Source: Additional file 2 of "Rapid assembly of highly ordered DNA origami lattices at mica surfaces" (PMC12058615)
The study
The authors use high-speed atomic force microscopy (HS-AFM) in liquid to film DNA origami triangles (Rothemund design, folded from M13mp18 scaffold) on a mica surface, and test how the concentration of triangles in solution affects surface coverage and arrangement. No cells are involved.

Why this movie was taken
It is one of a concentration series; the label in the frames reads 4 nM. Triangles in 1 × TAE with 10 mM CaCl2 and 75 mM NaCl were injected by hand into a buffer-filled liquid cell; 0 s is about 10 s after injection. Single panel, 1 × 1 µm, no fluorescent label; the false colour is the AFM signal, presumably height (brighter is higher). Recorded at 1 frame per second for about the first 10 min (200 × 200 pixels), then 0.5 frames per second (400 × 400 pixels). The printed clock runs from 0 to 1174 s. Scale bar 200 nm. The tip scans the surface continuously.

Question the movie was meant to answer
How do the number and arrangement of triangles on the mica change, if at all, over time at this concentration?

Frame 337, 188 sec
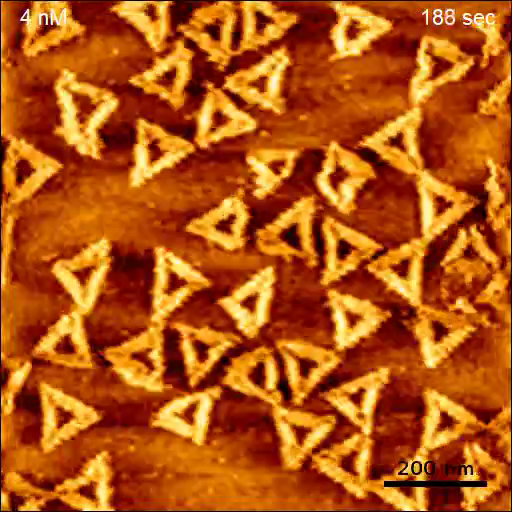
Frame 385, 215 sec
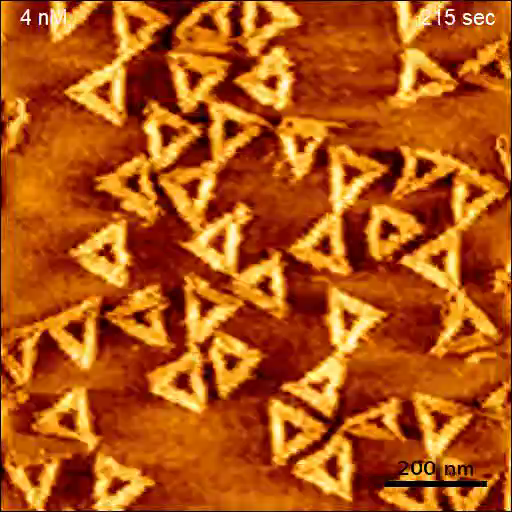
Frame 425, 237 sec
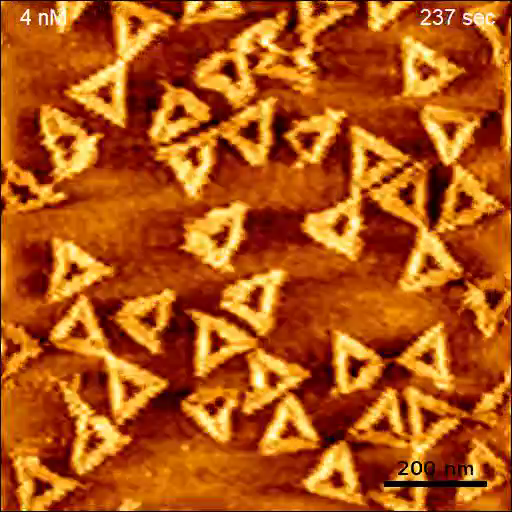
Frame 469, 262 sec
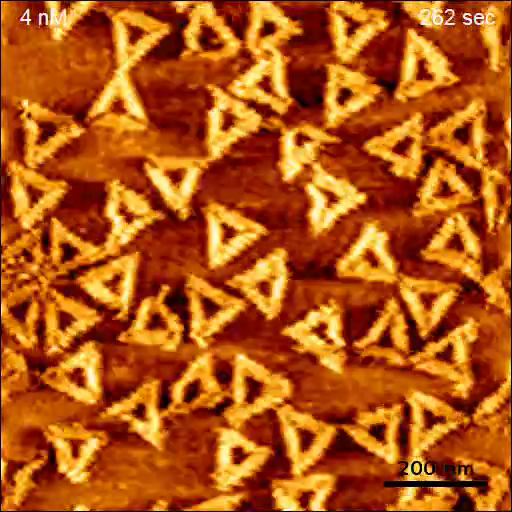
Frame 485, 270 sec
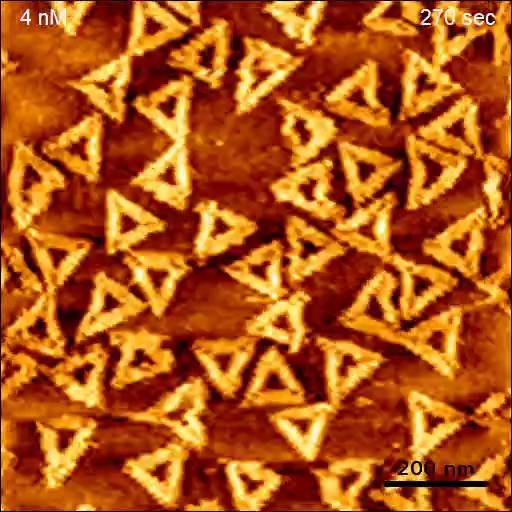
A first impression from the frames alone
Net uptake pauses, then is fastest when the surface is already more than half full. Seen: the count stalls near 45 from about 188 to 240 s, rises to about 65 by 289 s, pauses, then goes from 75–80 to 95–100 between 371 and 401 s before levelling near 110. Established: diffusion-limited supply and simple site filling should both slow down as time and coverage increase. Inference: late acceleration suggests delayed mixing after hand injection, lateral inflow from denser unscanned mica, tip-hindered adsorption on sparse mica, or retention helped by neighbours (cooperative binding). Counting error is about 10%, but the late rise is larger than that.

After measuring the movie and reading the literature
Triangle uptake stalls, then surges, before coverage saturates
DNA triangles cover the mica with stalls and late surges rather than a smoothly slowing rise, most clearly in four of five recordings; the paper's own coverage graph already plots this, and uneven delivery after hand injection is its most likely but untested cause.

The cause of this effect is untested: nobody measured supply, there was one run per concentration, and no premixed control was filmed. The effect itself is real.

Triangles landing from a uniform, still solution should accumulate quickly and then slow down. The 4 nM movie does otherwise. An automated count gives about 30 triangles for the first 100 s, a drift to 40, and a pause at 191-260 s with slope -0.01±0.02 per s. A change-point fit puts a burst at 265-289 s (0.78 per s). A slow stretch near 61 follows, then a climb to 73 and a step to 86 near 400 s. Three detection thresholds agree on the timing, and large-gap area shows the same stalls and drops. Absolute counts vary with threshold. The first reader's counts were somewhat high, and the first burst begins at about 37% of final coverage, not above half.

Of four other movies, three (8, 10, 12 nM) end with a rise faster than the phase before it at every threshold; 6 nM does so at two of three. A near-zero stall precedes the rise in two of four.

Delivery in pulses after hand injection is my preferred cause, about 55%. In the 6-12 nM movies the rise starts at 81-105 s but at 38 to 78 triangles, so time varies less than coverage. The 4 nM uptake stops and starts as coverage grows, so no simple rule of crowding fits. Burst rates exceed an estimate for still-water diffusion, with an assumed diffusion coefficient. Against this, the onsets are not identical, 4 nM starts much later, and sticking that switches on above undepleted solution could also outrun diffusion. Inflow across the surface is the strongest rival: in the first 4 nM burst the rim filled before the centre, though the other four movies show no consistent rim-first order. Tip hindrance is weakly supported, because the centre was not emptier than the rim. Cooperative retention could contribute; the dwell-time test was not possible because triangles move too far between kept scans.

The source paper plots the curve. Fig. 2a shows the 4 nM plateau and both rises. Its text does not remark on them, but names variable injection and slowly rising surface concentration, and shows that a small injection volume delays assembly. All other figures and supplements were viewed; none resolves the rise. No separate report was found.

Verdict: visible in the published graph, probably a delivery effect, and a caution against reading these curves as intrinsic adsorption kinetics. A premixed or flow-controlled repeat would settle it.

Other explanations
Cooperative retention by neighbours, about 15%. For: scan-to-scan match fraction rises from 0.3 to 0.9 with coverage, so crowding goes with immobility; 3 of 4 other onsets lie at 59-76% of final. Against: 10 nM starts at about 35%, 4 nM at about 37%, and 4 nM stalls again after its burst. The needed test, dwell time against number of neighbours, was not run: triangles move too much between kept scans (match about 0.3).
Lateral inflow across mica, or islands entering the field, about 20%. For: in the 4 nM first burst, saturation-normalised density near the rim went 0.36 to 0.55 by 278-292 s while the central bin stayed 0.33-0.35, rising later to 0.49; dense clusters appear at the left edge at 260-263 s. Against: no consistent rim-first order in the other four (8 and 12 nM had more at the centre before the burst). Wider frames exist only after about 25 min (Fig. 3, a check, uniform by then), so the direct test cannot be done.
Tip hindrance, about 5%. For: Fig. S1 (2 nM) looks sparser at 600 s than at 200 s. Against: during the 4 nM pause the centre was not emptier than the rim (45-53 vs 35-39 per µm²). Unscanned Fig. S4 tests final order, not uptake.
Counting, contrast, splice or field jump, about 5%. Against: three thresholds, gap area and the authors' separate software agree on the 4 nM shape; estimated drift is gradual (weak while triangles are mobile). For: blurred mobile triangles may be undercounted, so some of the rise could be better detection; pixel differences cannot exclude a splice.

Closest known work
Nearest, opened: PMC12058615 (source paper). Same movies and same curve in Fig. 2a, with the injection and diffusion explanation for differing kinetics. Left as new: only the explicit description of stalls and bursts, their onsets, and the comparison of onset time with onset coverage.
Opened in passages: PMC9853508, Dynamics of DNA Origami Lattices, a review including HS-AFM of triangle lattices without attraction; the passages read describe monolayer closure, not stop-and-go uptake.
Not opened, listings only: PMC8252642 (scaling up lattices on mica), PMC8277846 (cooperative adsorption on gold nanoparticles), PMC7827609 (deposition kinetics under different transport conditions). Kielar et al. 2018 is cited in PMC9853508 and was not read.
Six searches found no separate report of burst-like origami uptake; they cover openly licensed titles and abstracts only.

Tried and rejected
Fixed-threshold template detection counted spaces between triangles; replaced by a relative threshold with non-overlap. A parallel run returned nothing and was rerun serially. Smooth-mica texture fraction saturates after about 300 s, so gap area was used. Whole-curve fits: pseudo-first-order poor at 4 nM (rms 10.5 vs 3.9 for a stretched sigmoid), little difference at 6 nM (4.3 vs 3.9), and the 10 nM fit spoiled by a drop in counts near 265 s when display contrast or image quality changed; not used for 10 nM. Scan-to-scan pixel difference cannot reveal splices while triangles are mobile. Windows first chosen by eye were replaced by change-point fits, which weakened 6 nM and moved the 12 nM onset from 97 to 105 s.

